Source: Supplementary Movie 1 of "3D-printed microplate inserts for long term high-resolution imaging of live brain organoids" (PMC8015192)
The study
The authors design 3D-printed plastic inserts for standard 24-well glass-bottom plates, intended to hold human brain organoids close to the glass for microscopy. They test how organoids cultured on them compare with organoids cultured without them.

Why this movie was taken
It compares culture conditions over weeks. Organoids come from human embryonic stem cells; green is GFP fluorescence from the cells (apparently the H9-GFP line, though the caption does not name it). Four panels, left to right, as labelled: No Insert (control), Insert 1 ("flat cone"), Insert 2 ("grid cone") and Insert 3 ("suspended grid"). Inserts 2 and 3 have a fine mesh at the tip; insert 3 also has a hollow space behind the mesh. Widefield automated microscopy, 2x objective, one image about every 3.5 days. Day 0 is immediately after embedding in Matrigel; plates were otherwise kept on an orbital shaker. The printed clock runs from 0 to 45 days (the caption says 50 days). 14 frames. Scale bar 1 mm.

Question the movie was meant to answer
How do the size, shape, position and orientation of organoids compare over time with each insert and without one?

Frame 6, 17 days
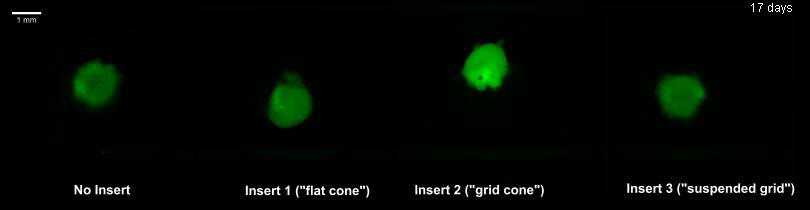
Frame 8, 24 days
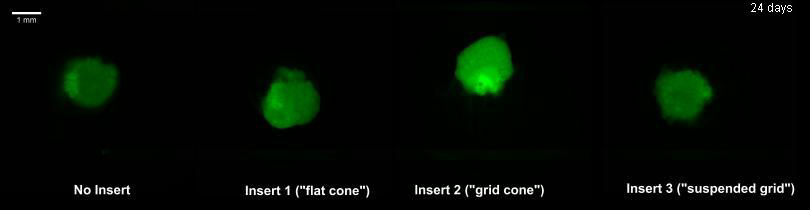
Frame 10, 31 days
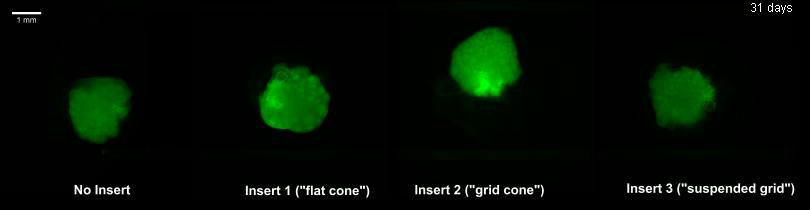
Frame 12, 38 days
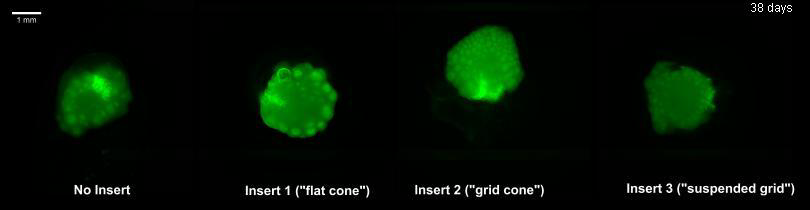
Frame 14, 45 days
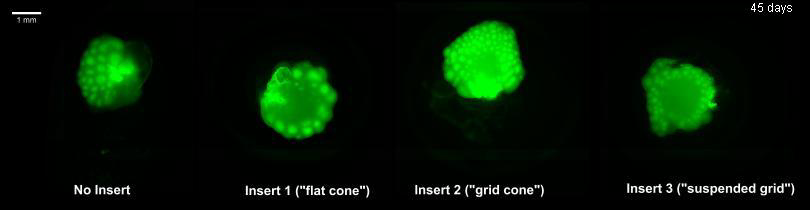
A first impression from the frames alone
Each organoid has one local GFP-bright domain, and a thin-walled ring, dome or veil later appears on or near that side. Seen: the grid-cone patch is clear by day 17 and a faint veil appears beyond that side around day 31. The suspended-grid rim spot is visible by about day 17 and a ring appears near it at days 31-35. The flat-cone has a brighter flank by day 21 and a ring nearby from day 28. The control's bright patch borders the dim dome at days 38-45, and both turn together. At day 45 the control and grid-cone patches lack resolved beads, so the order runs from beaded tissue to smooth bright patch to thin wall. Known: brain organoids can contain thin, cystic, choroid plexus-like epithelium next to thick neuroepithelium. Inference: the bright patch may be a dense, folded or differently fated border region that precedes a thin epithelium. Weak points: the control's small day-35 bulge is not clearly next to its patch, its early rim patch may not be the later face patch, and thick overlapping tissue would also look bright. There are only four organoids.

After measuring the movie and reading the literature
Bright spots and later cysts: no proven link
Four lab-grown brain organoids each have a bright green patch and each later shows a thin-walled or faint outgrowth, but only two of the four outgrowths first appeared on the patch's side, which chance can explain.

The tests this idea most needs cannot be run: blind scoring in many organoids, depth-resolved GFP, and tissue markers. The movie offers four whole brain organoids over 45 days, seen in flat projection. The reader proposed that a GFP-bright domain marks the side where a thin-walled outgrowth later forms, perhaps as a border tissue preceding thin epithelium.

The parts are real. In 3 of 4 organoids, those held by inserts, a bright domain keeps its bearing from about day 17 or earlier to day 45. The tumbling control has a rim patch on days 17-24, none distinct on days 28-31 and a face patch from day 35, which cannot be called the same region. Thin or faint structures appear in 4 of 4: a flat-cone ring on days 28-45, a suspended-grid ring on days 28-35 that gives way to a bright hook, a control bulge at day 35 followed by a large dim dome, and a grid-cone veil from about day 24, earlier than reported.

The link is weak. Only 2 of 4 first appearances lie within 45 degrees of the patch (chance p=0.26, hand calculation), and for suspended-grid that rests on a by-eye position; a shell profile gives 63-73 degrees. Flat-cone's ring is 53-62 degrees and about 0.9 mm away, inside a dim lobe present from days 10-14. The control bulge is 83-108 degrees away. The mean offset gives p=0.08, or 0.026 with a later control value; choosing the nearer of two candidates raises these to 0.40 and 0.18. Against my reading, offsets shrink later: the control dome to 45 degrees or less, suspended-grid to 3-13, and flat-cone's profile to 40-46.

The series 'beads, smooth patch, thin wall' fails in grid-cone, where 46% of patch-window pixels are clipped at day 45 against 1.3% a frame earlier. Fig 2a shows that image unclipped.

The likeliest account is ordinary, though untested here: low-aperture widefield makes thick or overlapping tissue look bright, and cerebral organoids often grow cysts by about a month. The other two movies cannot test it.

Fig 2a shows these organoids, but the text I read mentions no patch, ring or dome. The nearest paper I opened, PMC12488937, scores cysts at day 30. Only the positional link would be new, and four organoids do not establish it. I score it low.

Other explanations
1. Differently fated, hem-like border that seeds a thin epithelium, about 7%. For: grid-cone and suspended-grid side; cortical hem gives rise to choroid plexus in vivo (abstract). Against: first appearance displaced in 2 of 4; no marker.
2. Mechanical link (crowded, folded or anchored region, with cysts favoured at its free edge), about 6%. For: fixed bearings, cleft at the grid-cone patch. Against: the insert-free control also has a patch. Untested.
3. Rings and veil are bubbles, debris or codec artefacts, about 5%. For: faint signal, strong 8-px blocking. Against: flat-cone ring stays at one tissue position in 6 of 6 frames (9-14); suspended-grid ring in 3 successive frames; control dome in 3 of 3 late frames; both rings also appear in the independently scaled Fig 2a. The grid-cone veil could still be outgrowing cells or matrix.
4. Display scaling makes the patches: rejected, since they show in unsaturated frames and in Fig 2a. It does explain the missing beads at day 45 in grid-cone.

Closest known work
Nearest, PMC12488937 (passages opened): overt fluid-filled cysts mark low-quality brain organoids; cyst number and area scored at day 30. Same: cysts by about one month. Differs: no bright patch or cyst position.
PMC12990332 (passages opened): occasional cystic tissue; choroid plexus and fluid-filled cysts named as non-neural tissue that confounds segmentation. Differs: no time order.
PMC10692072 (passages opened): cysts segmented by MRI, including days 26, 36 and 42; called misdifferentiation. Differs: no GFP patch.
PMC7553118 (passages opened): telencephalic organoids with adjacent cortical and choroid plexus tissue and fluid-filled cysts, days 117-124. Differs: no live precursor.
PMC12390842 (passages opened): long-term light-sheet of early organoids, lumen growth and fusion; choroid plexus fate after WNT activation. Differs: earlier stage; no patch-to-cyst sequence in passages read.
PMC8097212 (abstract opening only): cortical hem gives rise to choroid plexus.
Left as new: only the patch-to-cyst position link, which no paper found reports (6 searches) and which these data do not establish.

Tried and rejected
Shell profile for thin-structure bearing: works for the grid-cone veil and late control dome, but blur halo and lobes dominate suspended-grid and early control frames (suspended-grid bearing wanders from -137 to 21 deg), so I used by-eye ring coordinates there; neither was blind. Ring matched filter: also scores blurred lobes at flat-cone frames 6-8, so onset was set by eye and diameter is approximate. Frame duplication: no identical consecutive frames in any panel. Straight vertical edge in flat-cone frames 8-11: the profile is graded; the sharpness comes from codec blocks and display gain. Growth-table text is garbled. Not run: blind scoring, replicates, depth separation, markers (no data).

